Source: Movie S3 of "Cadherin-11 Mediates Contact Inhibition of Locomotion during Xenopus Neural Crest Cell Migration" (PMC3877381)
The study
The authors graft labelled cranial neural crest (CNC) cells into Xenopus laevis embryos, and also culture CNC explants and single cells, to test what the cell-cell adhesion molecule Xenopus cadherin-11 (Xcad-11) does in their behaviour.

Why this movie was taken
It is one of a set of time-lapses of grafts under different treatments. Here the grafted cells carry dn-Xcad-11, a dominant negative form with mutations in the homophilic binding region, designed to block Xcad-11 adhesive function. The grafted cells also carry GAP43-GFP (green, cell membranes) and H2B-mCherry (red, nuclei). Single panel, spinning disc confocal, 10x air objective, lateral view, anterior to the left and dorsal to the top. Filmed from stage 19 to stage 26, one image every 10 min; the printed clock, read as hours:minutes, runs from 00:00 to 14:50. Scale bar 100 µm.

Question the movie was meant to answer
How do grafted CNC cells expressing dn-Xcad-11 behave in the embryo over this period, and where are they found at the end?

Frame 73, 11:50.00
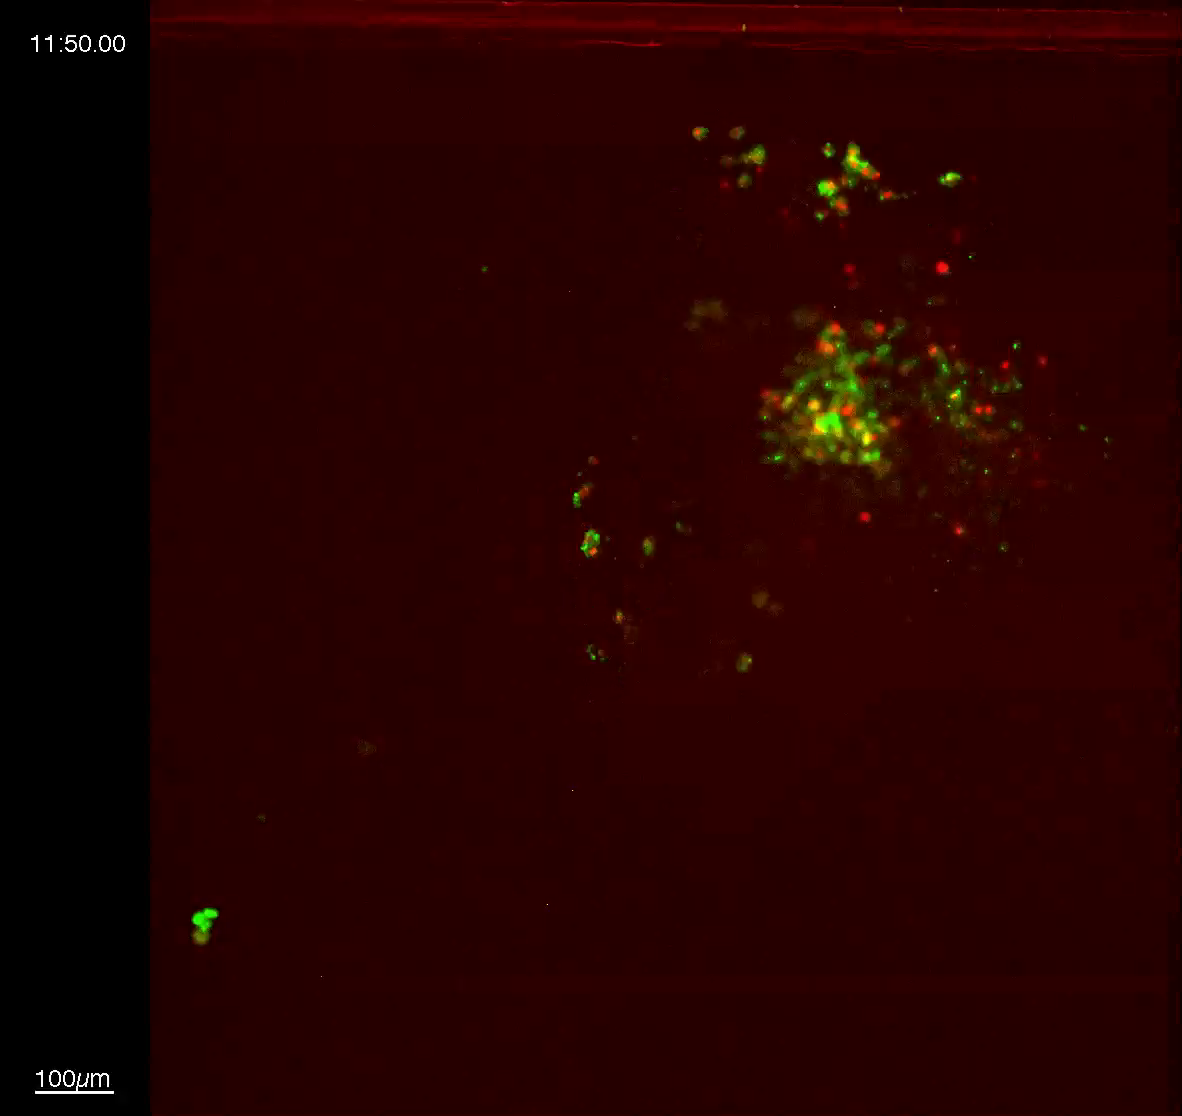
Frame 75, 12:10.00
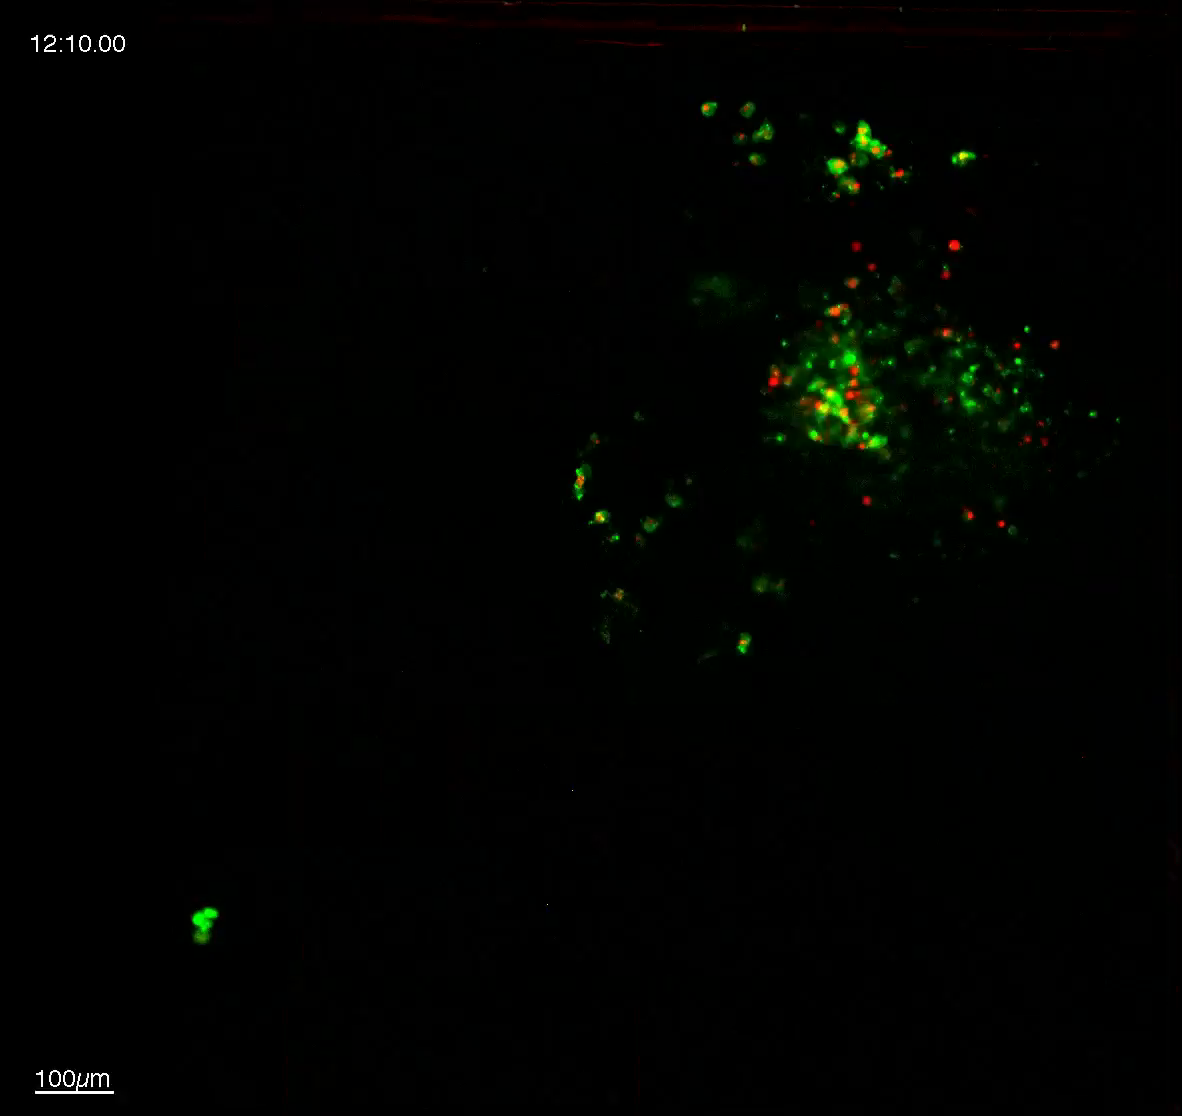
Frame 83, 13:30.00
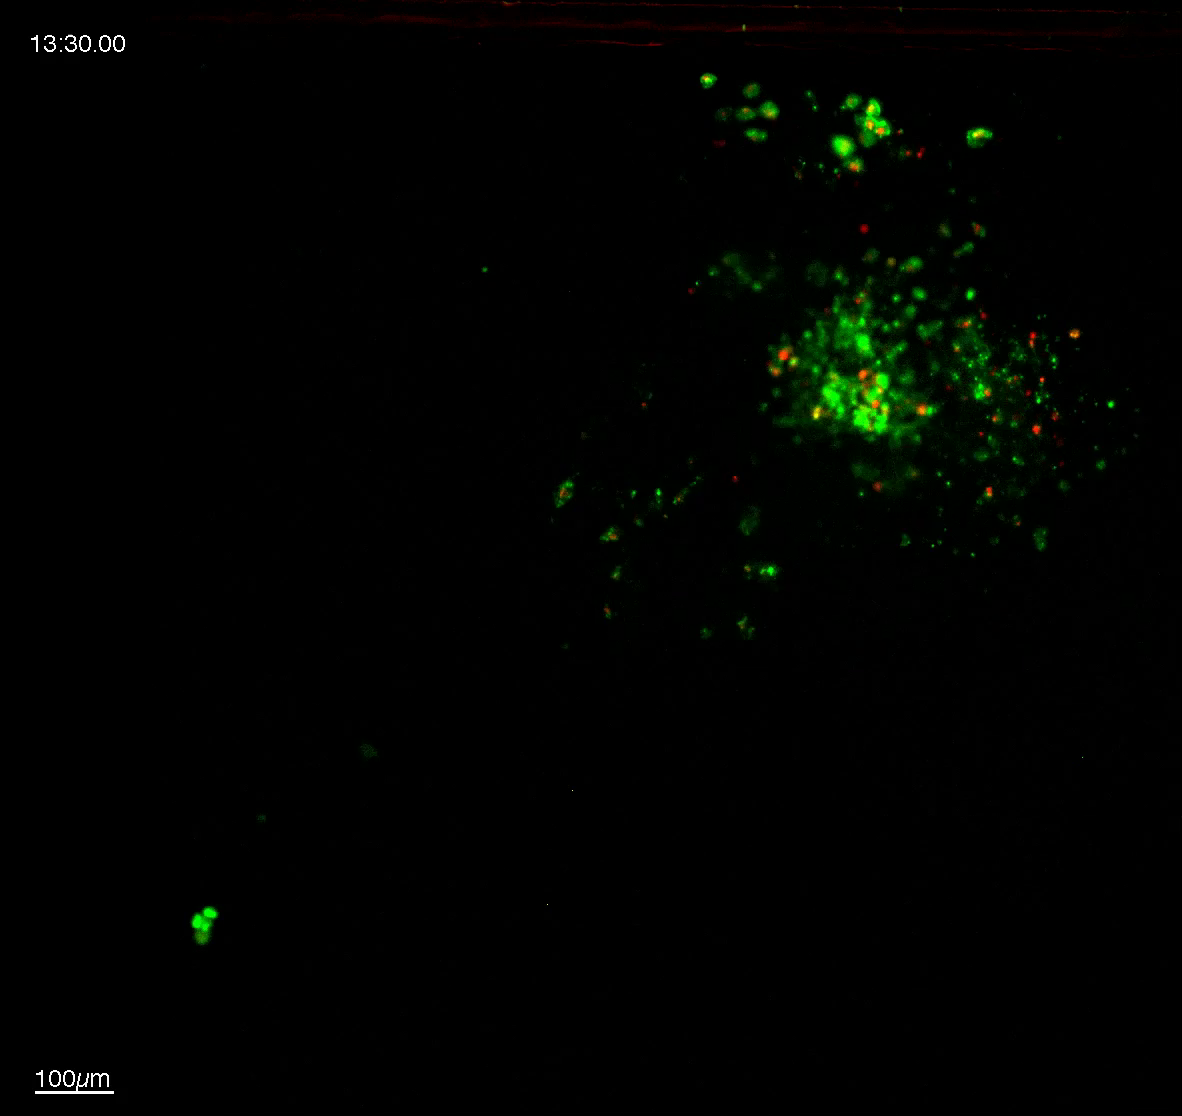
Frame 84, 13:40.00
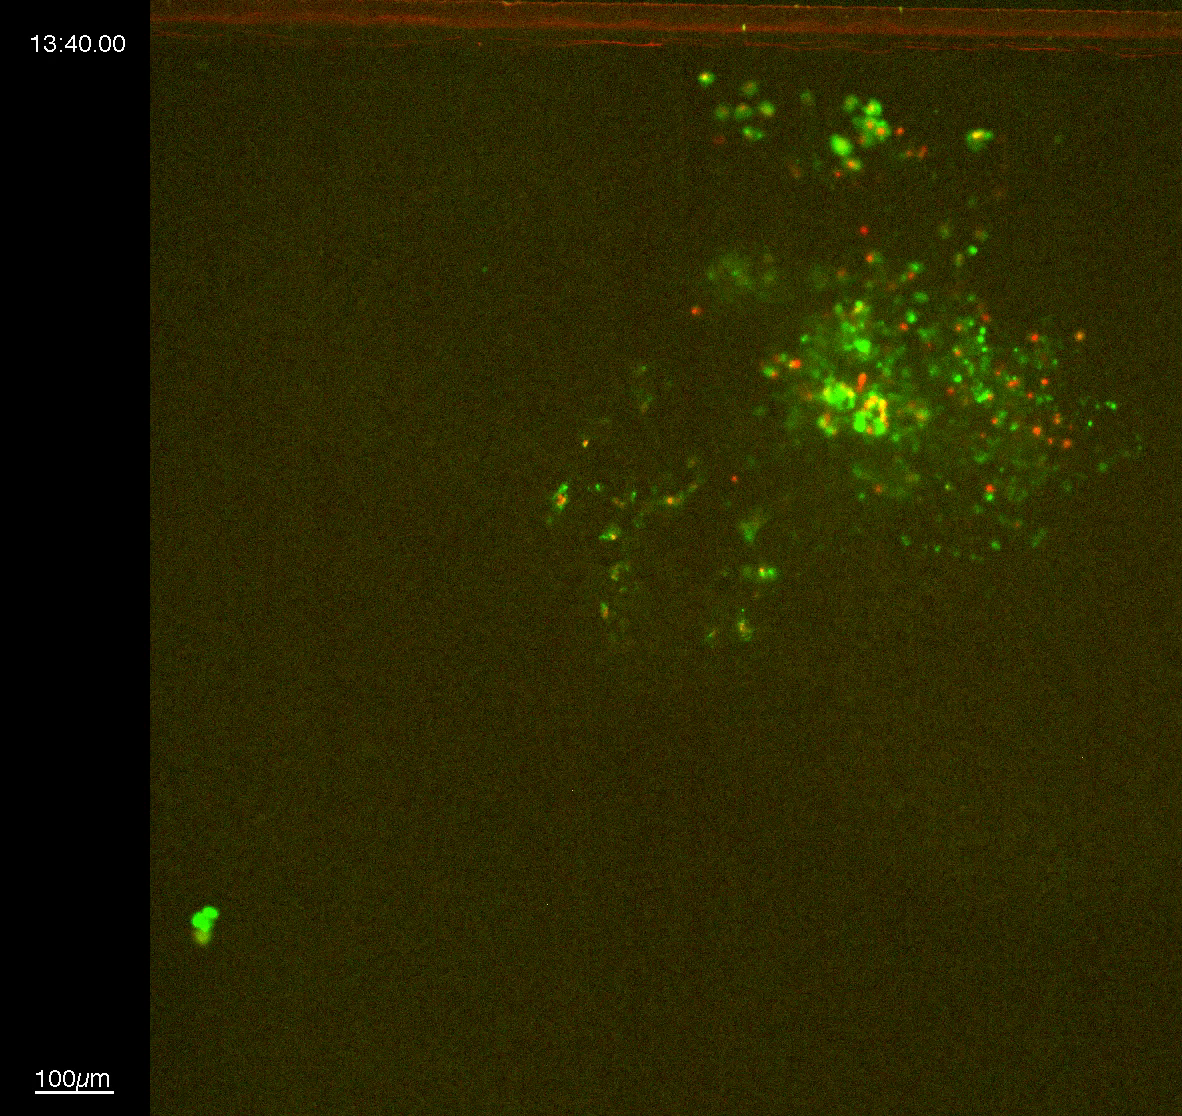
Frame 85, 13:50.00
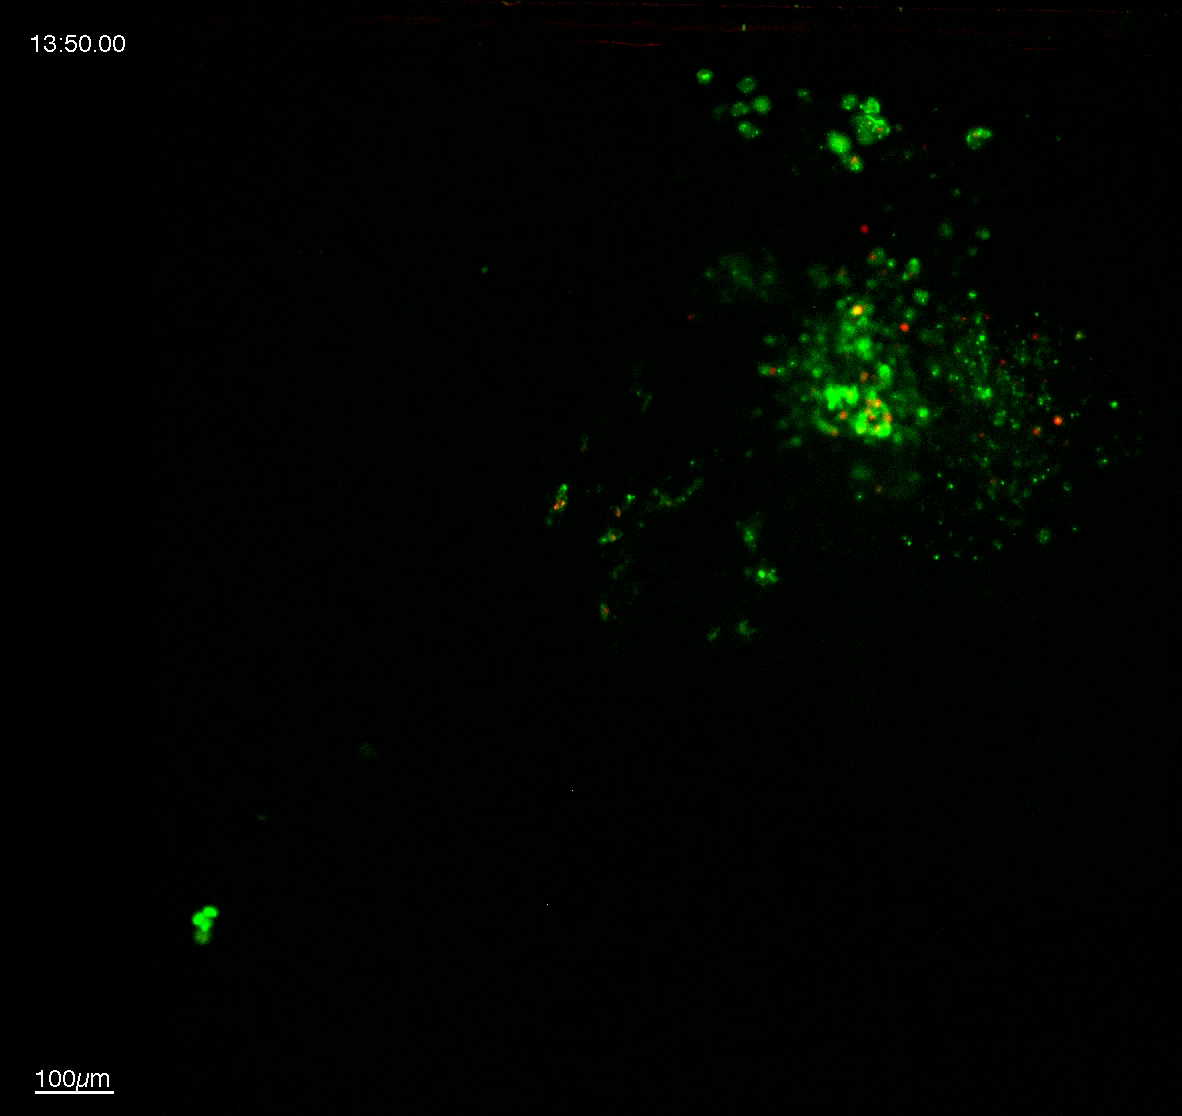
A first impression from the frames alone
A single dn-Xcad-11 cell advances ventrally and anteriorly while the embryo is nearly still and its neighbours stay put. Seen: after about 12:40 the dorsal cells and nearby compact cells hardly move, yet this cell shifts some 70 µm ventrally, around 30 to 35 µm per hour. At 13:50 its nucleus moves toward the end facing travel while the membrane outline barely moves. A smaller body dorsal to it takes the same direction more slowly. Established: crest migration usually relies on contacts between cells. Inference: one escaped cell may crawl persistently along a normal route without a stream behind it, so the block may impair leaving the mass more than movement itself. Low mutant dose in this cell, or local tissue shear, could also explain it.

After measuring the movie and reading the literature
Stray crest cell creeps ventrally, but not alone
In one frog embryo whose grafted neural crest cells carry an adhesion-blocking protein, one detached cell moves about 60 to 70 µm towards the belly side while the rest of the embryo is nearly still, but a second labelled body moves with it at a steady distance, so the film does not show that a lone cell can migrate without contacts.

The tests that would show lone-cell migration cannot be run here: host cells are unlabelled, there is no depth information, the mutant is untagged, and there is one dn-Xcad-11 film. What follows is one embryo.

Neural crest cells normally leave their dorsal source as streams and take direction from contact with one another. The first reader saw one grafted cell, in an embryo whose graft carries an adhesion-dead cadherin-11, creeping ventrally late in the film, and proposed that an escaped cell can keep going without a stream.

The movement is real. The whole embryo shifts upwards until 12:40, then stops. From then to the end the elongated cell goes 72 µm ventrally and 19 µm anteriorly, about 33 µm/h. A coarse fit of drift, rotation and stretch leaves about 60 µm. It keeps one nucleus and changes shape, which argues against cells entering focus in turn. The forward shift of the nucleus at 13:50 is one time step, followed by a jump of the membrane.

"Single" is the weak word. Of nine bodies tracked cleanly up to 14:00, six stay within 8 µm, one moves 19 µm and two exceed 40 µm: the cell and the smaller body dorsal to it. That body keeps 72 to 88 µm away to the end. Either two crest cells share a route, or local tissue carries both. Against tissue flow, the nearest compact neighbour hardly moves and the pair's steps correlate only weakly (0.29). For it, another ventral body drifts 27 µm dorsally by the end, and my drift fit has no anchor among the ventral cells.

The direction is ordinary. In the wild-type film the front stream turns anteriorly below the eye region late on, and in the Dsh(DEP+) film two separated bodies advance at about 14 and 37 µm/h in a still embryo. None was seen in the morpholino film. The isolated spots in the wild-type film are debris fixed in the frame, so a lone wild-type control is missing.

The paper covers most of the context. Fig. 2C places ventral cells beside the eye and draws one long anteroventral track, which I cannot match to this cell. Fig. S2C shows separate ventral groups later. In culture, two or three crest cells together, or brief contacts, improve directed movement, and cadherin-11 without its extracellular domain still supports adhesion to matrix.

Verdict: observation confirmed, with a companion; cause untested. Escaped cells near a normal route is likeliest (65 percent), local tissue flow next (20).

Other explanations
(1) Local tissue flow carries E and D together: about 20 percent. For: both go the same way at constant spacing, and N3 goes the opposite way late, as in a swirl; the drift fit has no anchor in the ventral group. Against: N1, the nearest compact body, moves 6 µm while E moves 48 µm; E-D step correlation is only 0.29 (n=12 steps). Neither is decisive, as depth is unknown. (2) Different cells entering focus in turn: about 5 percent. For: green peak falls from 151 to 79 or less with changing gain. Against: one continuous body with one nucleus in nearly every frame. (3) Contact-independent persistent crawling of a dn-Xcad-11 cell: about 10 percent; the one companion D speaks against it, unlabelled host crest is untested. (4) Low mutant dose in E: untestable, no tag, and compatible with all of these. Whole-embryo drift is rejected.

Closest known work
Nearest: PMC3877381 (source, opened): same embryo series; plots a far anteroventral dn-Xcad-11 track. Left as new: only the late speed and the paired motion in one embryo. PMC2913244 (opened): isolated Xenopus crest cells respond poorly to Sdf1, but groups of two or three, or cells with transient contacts, respond better; differs: culture chemotaxis, N-cadherin. PMC3272547 (opened): scattered crest cells move randomly beyond 300 µm from a cluster and tend to move towards it when nearer; E moves ventrally, attraction not tested. PMC4786774 (opened): cadherin-11 lacking its extracellular domain still supports adhesion to fibronectin; different construct. PMC4893160 (opened): cranial crest needs no leader cells, while trunk leaders cut off from followers pause; chick and zebrafish, no cadherin block. PMC5708760 (found, not opened): cadherin-11 ectodomain promotes crest migration.

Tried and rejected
Frames 73-77 for speed: rejected, embryo moving. Region registration around E alone: mixes drift and cell motion, replaced by a blob tracker. Automatic peak tracking across the mass as a null: scatter up to 72 µm, equal to E's own shift, because trackers can hop between crowded cells; it neither supports nor excludes E. The same tracker on 11 dorsal blobs gave a median of -7 µm and at most 18 µm. Tracks V1, V2 and late N1, N2, P1, P3: merged, not used after merging. Isolated spots in S1 as lone wild-type cells: debris. S4 tracks A and A-from-72: jumps or loss of signal. Host tissue in raised-background frames: only haze. A first statistics call returned nothing.

